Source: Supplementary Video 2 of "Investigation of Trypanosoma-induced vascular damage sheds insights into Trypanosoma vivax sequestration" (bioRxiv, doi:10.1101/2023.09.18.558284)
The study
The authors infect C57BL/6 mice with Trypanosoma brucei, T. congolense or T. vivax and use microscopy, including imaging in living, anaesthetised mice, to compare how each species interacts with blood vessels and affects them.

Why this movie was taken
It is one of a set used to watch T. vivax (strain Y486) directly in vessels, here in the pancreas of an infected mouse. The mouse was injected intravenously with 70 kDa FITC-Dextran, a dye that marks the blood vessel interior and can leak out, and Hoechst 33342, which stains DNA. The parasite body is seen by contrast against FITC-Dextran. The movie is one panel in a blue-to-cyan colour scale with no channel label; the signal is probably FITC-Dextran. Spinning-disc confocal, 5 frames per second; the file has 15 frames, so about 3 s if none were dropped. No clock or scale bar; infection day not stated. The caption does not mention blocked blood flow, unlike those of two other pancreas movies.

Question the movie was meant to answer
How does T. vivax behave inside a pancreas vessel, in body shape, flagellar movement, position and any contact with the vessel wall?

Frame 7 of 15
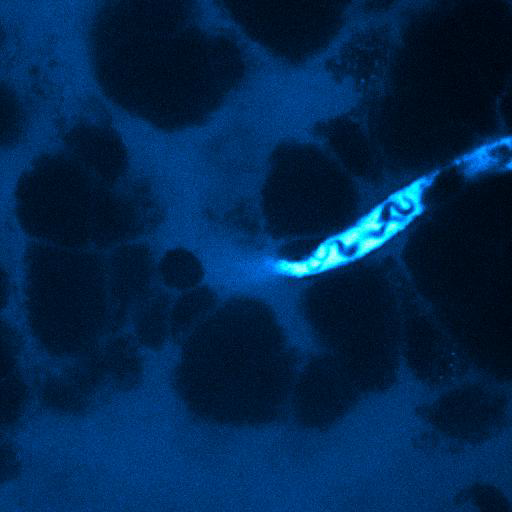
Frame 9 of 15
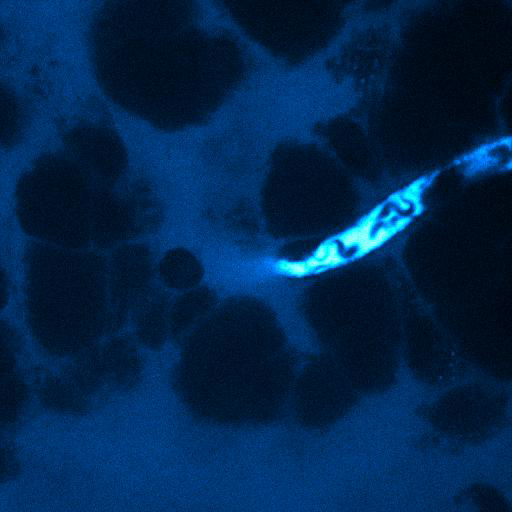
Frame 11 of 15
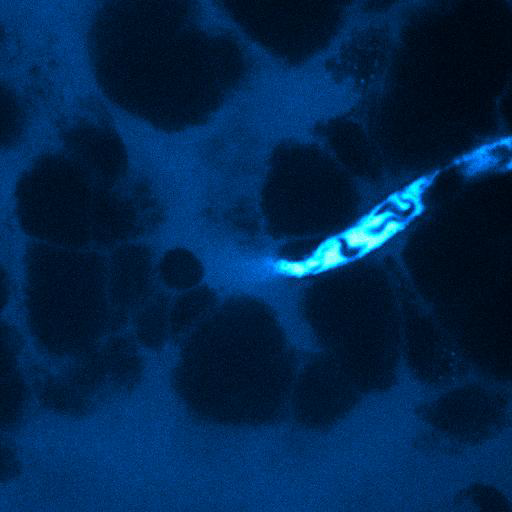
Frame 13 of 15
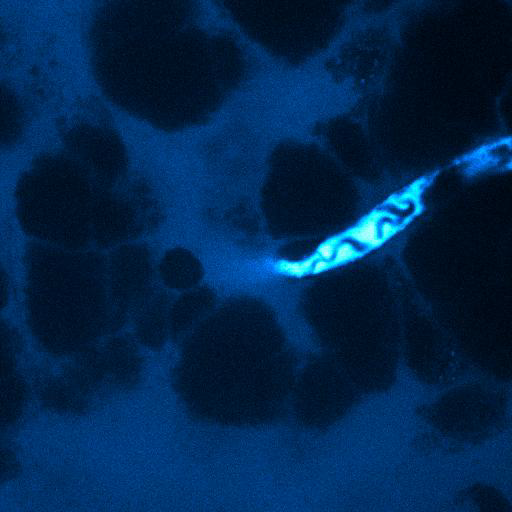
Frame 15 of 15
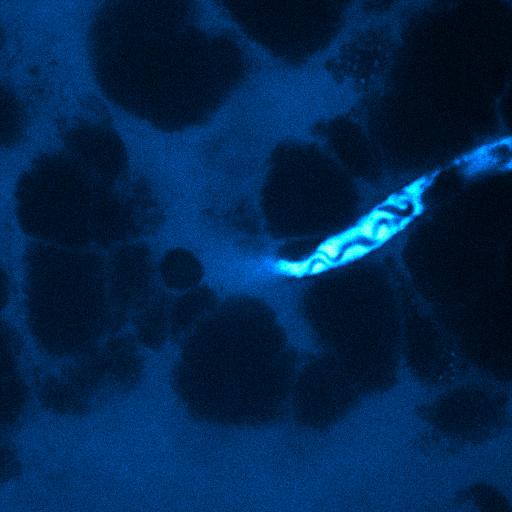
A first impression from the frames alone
A compact tick shape holds for about a second, then re-extends: a possible pause or slowed beat in a confined T. vivax. Frames show: from frame 7 to about frame 12 (about 1 s at the stated 5 frames per second) the main bend stays a compact tick with only small changes. A broad arch then appears by frame 13 and becomes a longer, flatter limb by frame 15, while strands in the other half keep changing. Established knowledge: free T. vivax in mouse blood beats at about 14–29 Hz (cited in the earlier notes), so such a bend should turn over many times in that interval. Inference: the cell may stall, beat slowly under confinement, or sit buckled before releasing. Repeated sampling of the same phase is possible, but it fits poorly with crisp outlines followed by gradual, correlated change. A wrong frame interval or slowed or dropped frames could also explain it.

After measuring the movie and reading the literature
Trapped parasite holds one bend, then moves on
In a small pancreas vessel, one of two T. vivax cells changes shape smoothly, holds a tick shape for about five frames (0.8 s if the stated rate is right), and then the bends of its body move back the other way; whether this is truly slow beating cannot be settled because the frame interval and exposure cannot be checked.

Two slender parasites lie end to end in a vessel about 12 um wide, thrown into bends that reach the walls. The first reader flagged one of them, whose thick part folds into a tick and stays there.

First the limits: the frame interval, exposure and blood flow cannot be checked from the files, and the paper's text has no match for exposure or beat. Any statement in seconds rests on the stated 5 frames per second.

The observation holds, in 1 of 2 cells. The tick overlaps its frame-8 outline by 0.79, 0.86, 0.67 and 0.51 at frames 7, 9, 10 and 11, then by 0.31 and 0.04. That is five frames, 0.8 s as stated. An arch and a flatter limb follow. Tissue drift is at most 0.08 pixel per axis and no frame repeats; frame order matters for every parasite region and not for background.

Is it a distinct pause? Only weakly. Smooth surrogate motion gives as good a hold in about 3% of runs for the tick and for the flagellum of the same cell, before correcting for nine regions; the second cell and Videos 3-5 show none. Frames 1-3 are about as still.

The hold is better described as a turning point. Before it, 13 of 19 reliable pattern shifts in this cell go left and none right; after it, 12 of 17 go right. The 4 late leftward ones are all at the distal flagellum, so the body turns but the whole flagellum does not visibly do so. The neighbour never turns (0 of 38 shifts rightward), so shared flow or drift is not the cause. These windows overlap, and it is one event. Wave reversal, sliding and re-extension remain untested.

Is the beat slow? Free T. vivax in mouse blood beats at 27-29 Hz in the examples read. Four other movies also change in frame order, so slowness, or a timing problem, runs through the set. Crisp strands exclude exposures spanning a whole shape cycle, but blur did not separate slow motion from strobing. Absence of breathing or heartbeat jitter raises doubt about the clock or the circulation.

The paper prints a still of this vessel as Fig. 6A to suggest flagellar adhesion; Fig. 5 and the supplement show no time course. The nearest known result is T. vivax making base-to-tip beats with brief 0 Hz gaps over 800 ms, and T. brucei reversing when confined. What is left as new is the setting and, if timestamps bear it out, the pace.

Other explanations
(1) True interval shorter than stated, so ordinary beating and a sub-100 ms turn look slow (about 30%). For: no breathing-like jitter here and only smooth drift, no heartbeat jumps, in the heart movie; every movie looks slow. Against: Methods and all captions say 5 fps; well-held or non-beating tissue would also be still. 
(2) Strobing (about 20%): a beat whose rate drifts through a multiple of 5 Hz would seem to slow, stop and reverse, the form seen in cell 1. Against: needs exposures short against a 35-70 ms beat, and order kept in two cells and other movies. The blur test did not exclude it. 
(3) Chance slow spot in smooth motion: surrogates reach this self-similarity in about 3% of runs per region, and nine regions were tested; so the hold as a distinct state is weakly supported. This is compatible with any clock. 
(4) Unwell, cooled or hypoxic parasites in stagnant or ex vivo tissue (part of the 40%): no tissue motion, no clear flow; ex vivo imaging was also done in the study but is not stated for this movie. 
(5) Cell rolling or leaving focus: likely adds to the abrupt changes at f5-6 and f12-13; body contrast is paler then. 
(6) Drift, flow, duplicate frames or noise: under 5%.

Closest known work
Nearest: PMC4752354, opened, passages read. Same: T. vivax in mouse blood halts without losing its beat, then makes base-to-tip beats in an about 800 ms tumbling phase with short intervals scored 0 Hz; 90% show short wave reversals at very high viscosity. Differs: wet blood film, free cells, 500 fps, beat 27-29 Hz in those examples. PMC3499580, opened, passages read: T. brucei reverses its beat when confined by close pillars or collagen; differs in species, in vitro, beat about 18 Hz. PMC6759355, opened, passages read: T. carassii in zebrafish vessels at 500 fps, anchored by the posterior end, whip-like turns in capillaries without flow; no such hold in the passages read. PMC11865532, opened, passages read: T. congolense sequestration in engineered vessels; no beat data in those passages. Left as new: only a hold and turn in one T. vivax cell in a mouse capillary and, if the clock holds, its slow pace.

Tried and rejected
Frame duplication or splicing, tissue drift and noise: rejected for this movie; the drift method under-performed on the small Video 5 (returned -0.52 for an injected -0.2). Common flow: rejected, the cells shift oppositely. Reversal of the whole flagellum, claimed in my first draft: withdrawn, the distal flagellum window shifts left late. Blur as a clock: tick alone rho -0.72, but whole cell 1 -0.33, flagellum 0.02, mid cell 2 -0.03, Video 3 -0.31, Video 4 +0.14; Video 5 -0.84 may be its drift and bleaching; not used as evidence. A distinct pause repeating elsewhere: not found, 0 of 3 movies. AVI header timing and exposure: not available.

